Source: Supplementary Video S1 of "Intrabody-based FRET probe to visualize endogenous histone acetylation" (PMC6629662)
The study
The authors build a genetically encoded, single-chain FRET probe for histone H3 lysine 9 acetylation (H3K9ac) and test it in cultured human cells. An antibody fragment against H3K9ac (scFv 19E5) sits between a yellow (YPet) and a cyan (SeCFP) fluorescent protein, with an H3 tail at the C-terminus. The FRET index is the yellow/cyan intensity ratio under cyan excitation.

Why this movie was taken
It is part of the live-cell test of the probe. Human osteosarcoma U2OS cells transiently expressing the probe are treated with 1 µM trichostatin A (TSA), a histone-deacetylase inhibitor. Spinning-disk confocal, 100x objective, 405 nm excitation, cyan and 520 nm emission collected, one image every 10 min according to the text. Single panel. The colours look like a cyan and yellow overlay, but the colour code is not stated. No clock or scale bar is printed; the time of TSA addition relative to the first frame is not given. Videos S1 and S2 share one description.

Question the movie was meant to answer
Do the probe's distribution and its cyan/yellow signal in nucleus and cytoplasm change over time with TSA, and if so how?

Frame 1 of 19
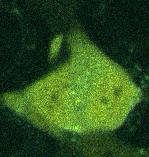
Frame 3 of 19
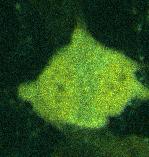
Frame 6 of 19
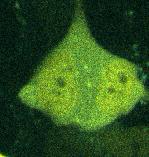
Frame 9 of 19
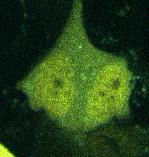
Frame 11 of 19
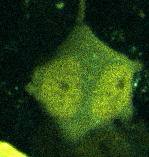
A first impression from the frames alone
Nuclear enrichment develops mainly because the cytoplasm loses probe while the nuclei hold theirs. The frames show nuclei that start barely above the cytoplasm and end clearly enriched, with most of the change complete by about frame 14. The cytoplasm dims by roughly 40% (earlier estimate) while nuclear brightness stays nearly level. Simple relocation would predict some nuclear gain, although a small gain could be hidden by bleaching. Retention on H3K9-acetylated chromatin fits, because the antibody fragment binds H3K9ac and TSA raises acetylation. It is also possible that bound probe is protected from degradation while the free pool turns over. Thinning, bleaching balanced by import, and focus remain alternatives.

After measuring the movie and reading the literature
Cytoplasm dims while nuclei keep acetylation-probe brightness
In both filmed cells given the drug TSA (three nuclei), the cytoplasm loses over a third of its yellow probe glow while the nuclei stay level or gain about 10%, which fits known binding to acetylated chromatin plus a colour shift, but the cause was not tested in these movies.

What cannot be tested comes first. Both movies are TSA cells imaged in one plane; there is no vehicle, non-binding probe, z-stack or FRAP. The cause of the change is therefore inferred.

What is seen repeats in 2 of 2 cells and 3 of 3 nuclei. In S1 both nuclei keep their yellow brightness (105 to 107 and 117 to 118) while perinuclear cytoplasm falls 35%; in S2 the cytoplasm falls 39% and the nucleus gains 10%. Yellow nuclear enrichment rises 1.57- and 1.81-fold, 76-78% of it by frame 14, and 84-96% of the log change is cytoplasmic loss. Cytoplasmic yellow loss survives every background error tried.

'Nuclei hold their probe' is less secure. Brightness is not amount, because probe colour shifts. About half of the yellow enrichment is colour change (49% and 59%, but 25-79% with background error). Cyan enrichment alone is 1.26-1.28-fold (range 1.14-1.44), so some redistribution remains in all three nuclei. Whether nuclear cyan itself falls cannot be told: its sign depends on background.

The simplest account is known mintbody behaviour: more acetylated H3K9 holds more probe on chromatin and the exchanging pool falls. The paper's HeLa DMSO arm and Y105G mutant support it. Several results go against a complete explanation. In-section totals do not balance: cytoplasm falls to 0.61 and 0.72, nuclei to 0.81 and 1.07, so signal is lost overall. HeLa enrichment over the same three hours is much smaller. Cytoplasmic colour drifts about 11% although Fig. 2b is flat. The cyan peak rises rather than falls on binding in vitro, which weakens simple colour unmixing. The mutant still shows some colour rise with TSA.

Bleaching, focus, thinning and turnover cannot be separated. Thinning alone is less likely because S2 dims at constant cytoplasmic area. Selective degradation of free probe is not supported by blots, which are population measurements. A background drop at frames 8-9 occurs in both movies; the trend is present on both sides, but S1 cytoplasm drops more than its trend there.

The paper reports nuclear accumulation, prints this cell in Fig. 2a, plots HeLa N/C, and does not plot the separate intensities. The closest paper opened, PMC5394682, already describes nuclei brightening and cytoplasm darkening after TSA with an H3K9ac mintbody; PMC4522274 reviews the mechanism. The observation is real and ordinary. What is left is a caution: in these two cells 'accumulation' is mostly cytoplasmic loss and colour shift, with little or no absolute nuclear gain.

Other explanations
1. Colour change plus uniform signal loss, no redistribution (about 12%). For: colour is 49% (S1) and 59% (S2) of the log change in yellow N/C, 25-79% across background errors (from a check values). Against: cyan N/C gains in 3 of 3 nuclei.
2. Thinning or focus as the main cause (about 13%). For: S1 changes shape, cytoplasmic area 0.79. Against: cytoplasm between the nuclei falls too; S2 falls at area 0.98. Not excluded: no z data.
3. Degradation of free probe with bound probe protected (about 5%). For: pattern and net loss fit. Against: blots show probe amount unchanged with TSA (U2OS a check, at 150 nM for 5 h; HeLa). Population blots, so not excluded per cell.
4. Acquisition or display change at frames 8-9 (about 5%). Real in both movies; the trend runs on both sides, but it may add to the S1 drop.
Bleaching is a candidate for the net loss, not for the N/C rise alone. Two weak checks: dim S1 neighbour 24.9 -> 33.9; S2 left strip rises late (30 -> 50) as cells move in. Neither is a clean control.

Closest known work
Nearest, opened: PMC5394682. Tobacco BY-2 cells with H3K9ac-mintbody-GFP become brighter in the nucleus and darker in the cytoplasm within 1 h of TSA; free GFP N/C does not change; it also says human-cell mintbody accumulates in nuclei 'in accordance with its decrease in the cytoplasm'. Same: binder family, drug, direction, cytoplasmic loss. Differs: plant cells, no FRET. Left as new: only the number, that in these two U2OS cells 84-96% of the yellow N/C change is cytoplasmic loss; not a new phenomenon.
PMC4522274, opened: review; unbound binder diffuses to the cytoplasm, so N/C reports bound versus unbound. Same mechanism.
PMC5903671, abstract only: nanobodies engineered to be degraded when unbound; related to the protection reading.
Sato et al. 2013 (original mintbody) was not found by search and not read.

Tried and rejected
First segmentation merged nuclei in S1 frames 17-19 and let in a neighbour; replaced. S2 whole-cell totals before frame 4 dropped (cell cut by frame or mask). Single G rejected for a range. Neighbour cells as bleaching controls rejected in both movies. The claim that nuclear cyan falls was withdrawn after the background test. The claim that cytoplasmic colour is constant was narrowed (falls about 11%).

